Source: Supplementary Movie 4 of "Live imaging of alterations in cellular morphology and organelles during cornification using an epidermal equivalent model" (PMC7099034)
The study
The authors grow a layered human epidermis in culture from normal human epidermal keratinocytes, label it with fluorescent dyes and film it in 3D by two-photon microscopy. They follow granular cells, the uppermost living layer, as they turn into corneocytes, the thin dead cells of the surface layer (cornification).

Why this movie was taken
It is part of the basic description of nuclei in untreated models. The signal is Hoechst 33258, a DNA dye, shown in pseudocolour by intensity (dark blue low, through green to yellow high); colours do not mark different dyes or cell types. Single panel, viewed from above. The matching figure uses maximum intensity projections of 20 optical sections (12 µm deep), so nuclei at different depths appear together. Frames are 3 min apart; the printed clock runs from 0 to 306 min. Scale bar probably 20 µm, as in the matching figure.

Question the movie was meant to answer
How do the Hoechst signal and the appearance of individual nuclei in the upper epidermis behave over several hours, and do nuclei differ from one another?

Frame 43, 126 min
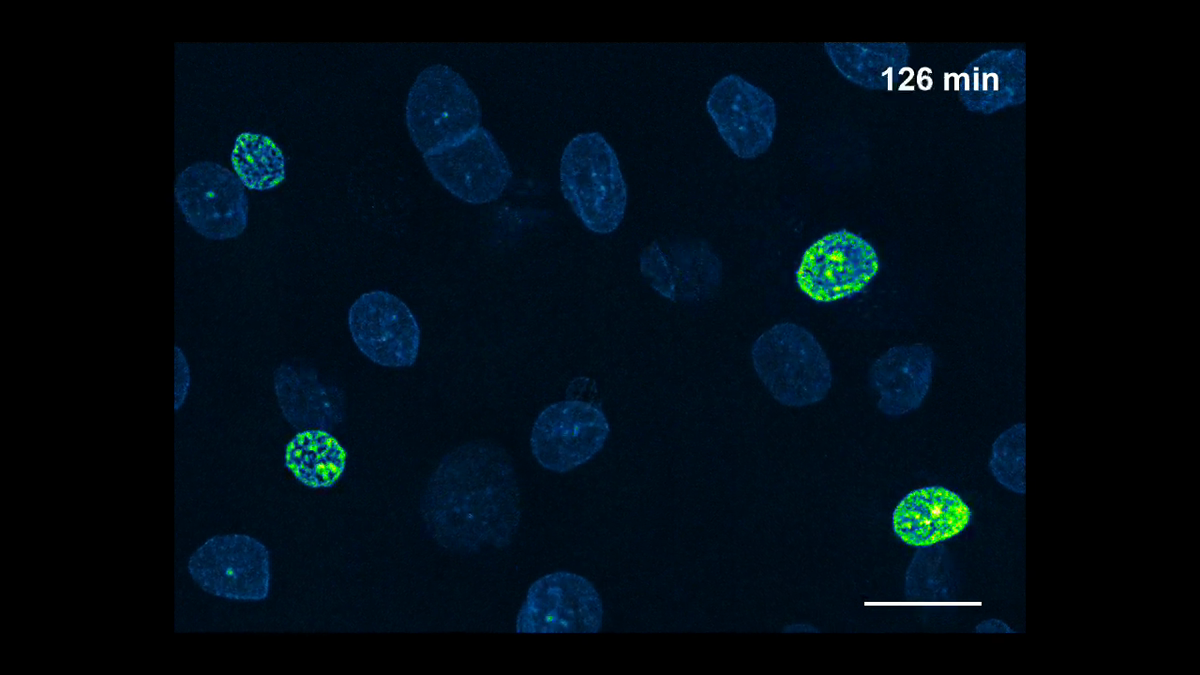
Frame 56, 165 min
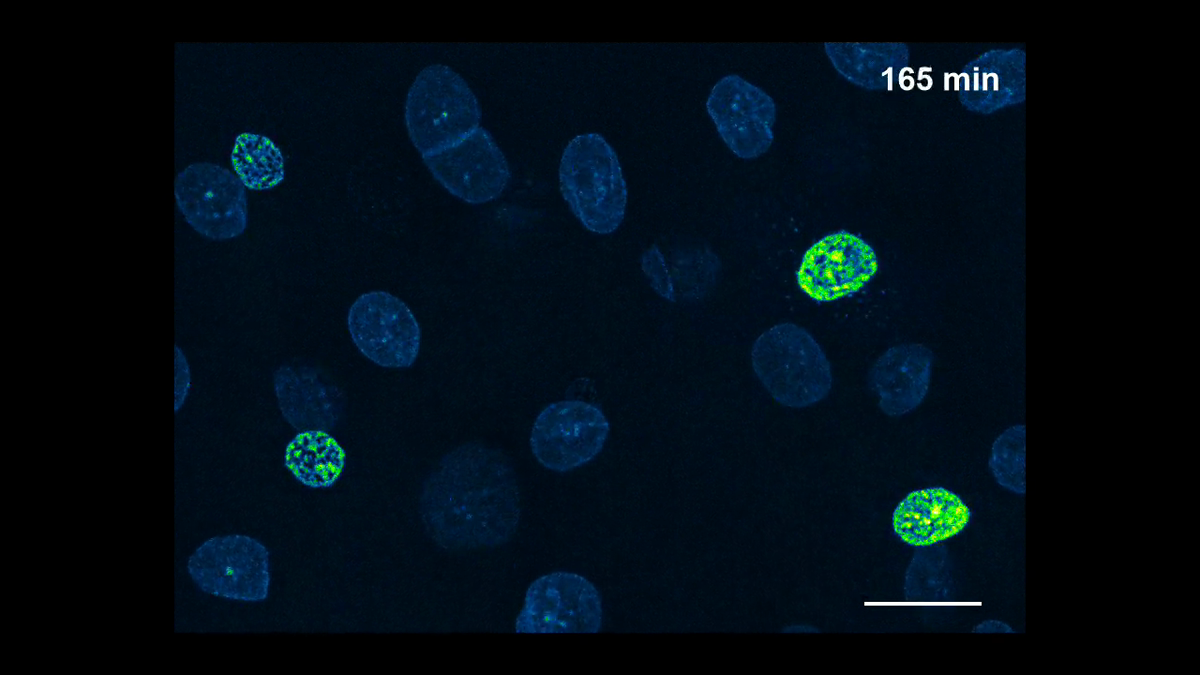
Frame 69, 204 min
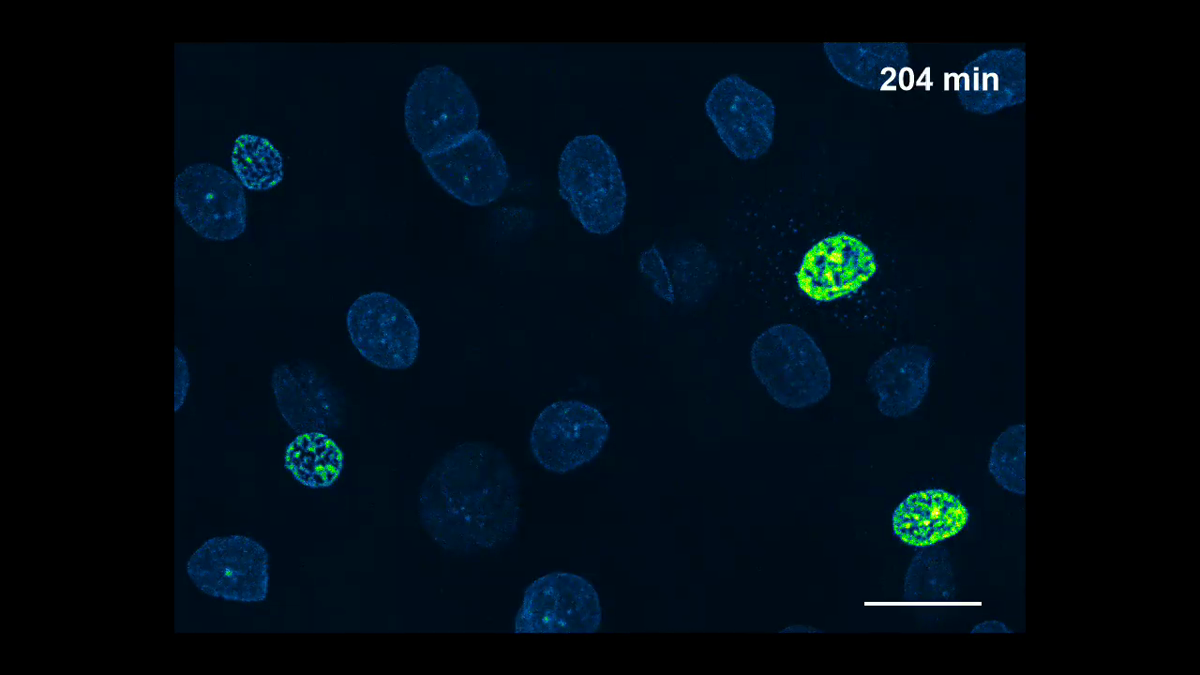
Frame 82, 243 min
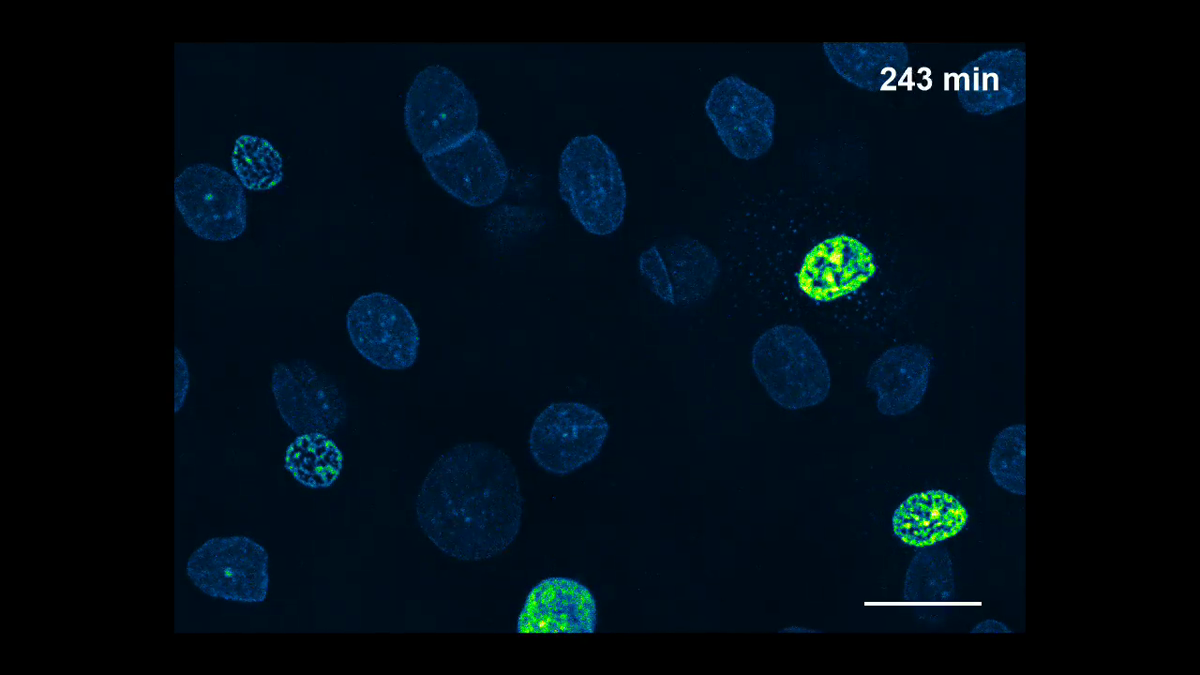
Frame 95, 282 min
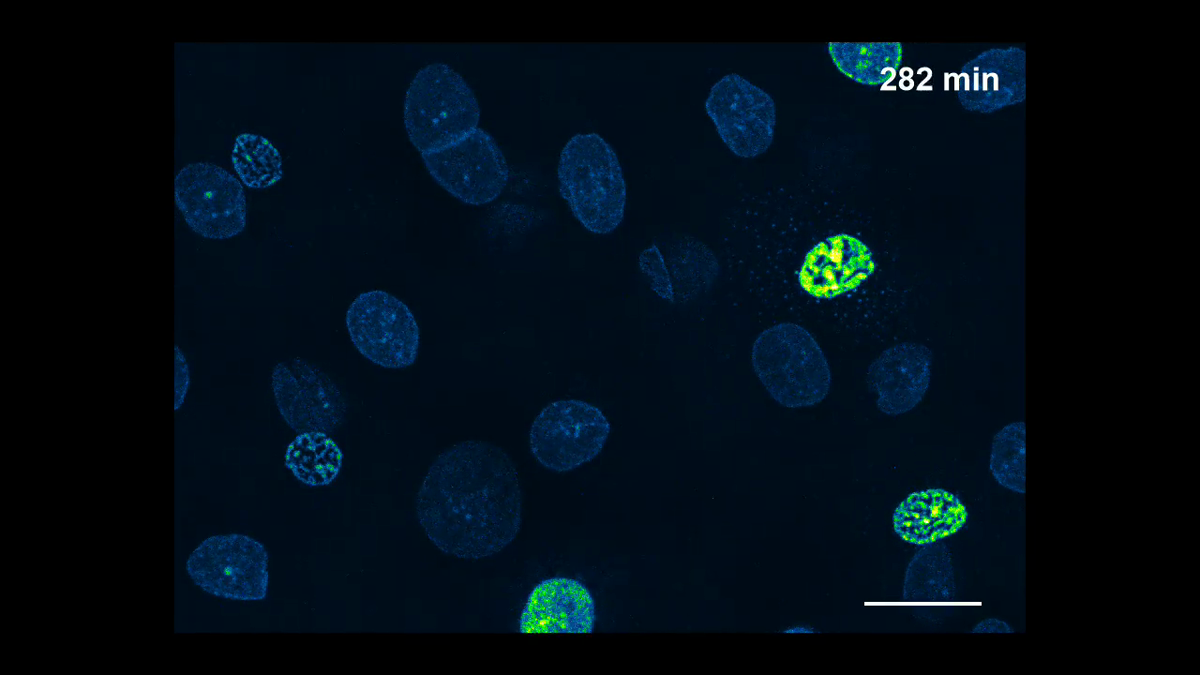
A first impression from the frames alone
Halo of Hoechst-positive dots in only one of the transitioning cells. Seen: dots are barely detectable near 126 min, clear by about 147 min, and more numerous to about 243 min. They persist to the end as separate points on several sides of a nucleus that stays sharp-edged and bright. The first cell started about 30 min earlier and passed through the same rim and switch, but never shows a comparable halo. Established: Hoechst can stain mitochondrial DNA and can be held in acidic vesicles, and nuclear DNA can leak if the envelope fails. Inference: the cytoplasm became stainable, or DNA or dye arrived there, about 90 min after the nuclear switch. The punctate form without nuclear dimming fits mitochondrial nucleoids or vesicles better than wholesale nuclear leakage. If these are nucleoids, mitochondrial DNA would outlast the first phase of nuclear condensation.

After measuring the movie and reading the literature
Dye dots appear around one dying skin cell
In one of four dying skin cells that could be followed in this film, a faint glow and then about two hundred fixed DNA-dye dots lit up around the nucleus more than an hour after the cell changed, on average nearer ones first; what the dots are is untested.

What the dots are cannot be tested here: the movie has one dye, shown as a projection. What can be tested is whether they are there, and they are, in one cell. In this cultured human epidermis cell C of Fig. 1g becomes a corneocyte at about 42-51 min and later gains a halo of Hoechst-positive dots. That is 1 of 4 transitioned cells that can be followed, and 1 of 2 seen from their switch for more than two hours. Two more cells switch late at the frame edge and cannot be judged. In four other Hoechst movies none of 5 cells gains a halo; in the longest comparison, Movie 5, haze rises but blue dots decline.

The halo is not noise. The same detector finds 147 dots within 12 µm of C, against 18 near D, 3 near A, 3 near B and 2-17 near untransitioned nuclei away from C. Dots are first detectable near 126 min and are still brightening at the end. A compression change at frame 67/68 exaggerates the jump, but growth occurs on both sides of it. Two details of the first reading need correction: the halo reaches about 19 µm, not 10, and it does not settle at 243 min.

The dots do not move: 87% are in place after 84 min, against 23% by chance. On average nearer dots light up sooner, from 198 min beside the nucleus to 285 min at 14-21 µm. This tendency survives correction for brightness, but is significant in only one of three sectors, is not monotonic between 7 and 14 µm, and shrinks to 15 min among the brightest dots. A faint haze seems to precede them, at one or two display levels.

The authors already describe Hoechst leaking radially from the nucleus minutes after flattening in most cells. A late version of that leak, held at fixed points, is my best guess at about 40%. Against it, their leak is common, diffuse and early, and C shows no net nuclear loss. Mitochondrial nucleoids, the first reader's preference, fit number, shape and immobility (about 32%); dye-binding granules remain (about 20%). I therefore leave the interpretation open.

The dots are not mentioned in the text or legends and are not visible in Fig. 1g. Cytoplasmic DNA fragments in cornifying cells are known from Trex2-deficient mouse tongue. What is left as new is a late, punctate, fixed halo in one human cell: a new case of a known kind, cause untested.

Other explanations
1. Resident DNA, probably mitochondrial nucleoids, made visible as dye reaches it. For: about 200 discrete immobile dots; cornifying cells have few, punctate mitochondria (source paper); of the four plotted nuclei only C is still rising near 300 min. Against: no label; outward order is not predicted by uniform dye entry; D and the 5 cells elsewhere lack dots. About 32%.
2. Non-DNA granules binding or trapping dye (former lysosomes, keratohyalin remnants). For: blue dots in Movies 5 and 6 coincide with vesicle or mitochondria/autophagosome labels. Against: those are present before the transition and do not grow; LysoTracker is lost after flattening (source paper). About 20%.
3. Display or compression artefact, 5%: the step at frame 67/68 sharpens dots, but growth precedes and outlasts it and A and B show none.
4. Dots in another layer, about 3%: they centre on C, but the view is a projection and depth cannot be checked.

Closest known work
Nearest: PMC7099034 (source, opened): same cells and dye, diffuse leak within minutes. Left as new: a punctate, fixed, late halo in one cell.
PMC5605544 (opened): loss of Trex2 gives TUNEL-positive DNA fragments in the cytoplasm of cornifying mouse tongue cells; authors speak of nuclear DNA leaking into the cytosol. Differs: mutant, tongue, fixed tissue.
PMC5527052 (opened): without DNase1L2 and DNase2, DNA stays in a nucleus-shaped compartment; this speaks somewhat against free leakage.
PMC10310762 (opened): perinuclear vesicles and disturbed nucleophagy in granular cells, before cornification.
PMC10744242 (review, opened): DNA and organelles degrade after granular cell death; no dots in passages read.
PMC4463621 (opened): nucleoids visible as patches with DNA dyes in other cells.
PMC5595809 (abstract only): several hundred nucleoids per cell.

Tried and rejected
Noise: same detector on A, B and untransitioned nuclei, and shifted positions: rejected. Compression step: real, cannot create the earlier rise. Moving vesicles: rejected, dots are fixed. Brightness bias in order: partial correlation 0.45, but the brightest dots differ by only 15 min and two of three sectors are not significant, so the order is kept as an average tendency only. D's area in a check is merged with a neighbour and is not used. Haze round D is near the measurement floor; a faint early rim is visible. Not possible: label co-localisation, DNase, single sections. One Movie 5 test ran out of memory and was rerun.

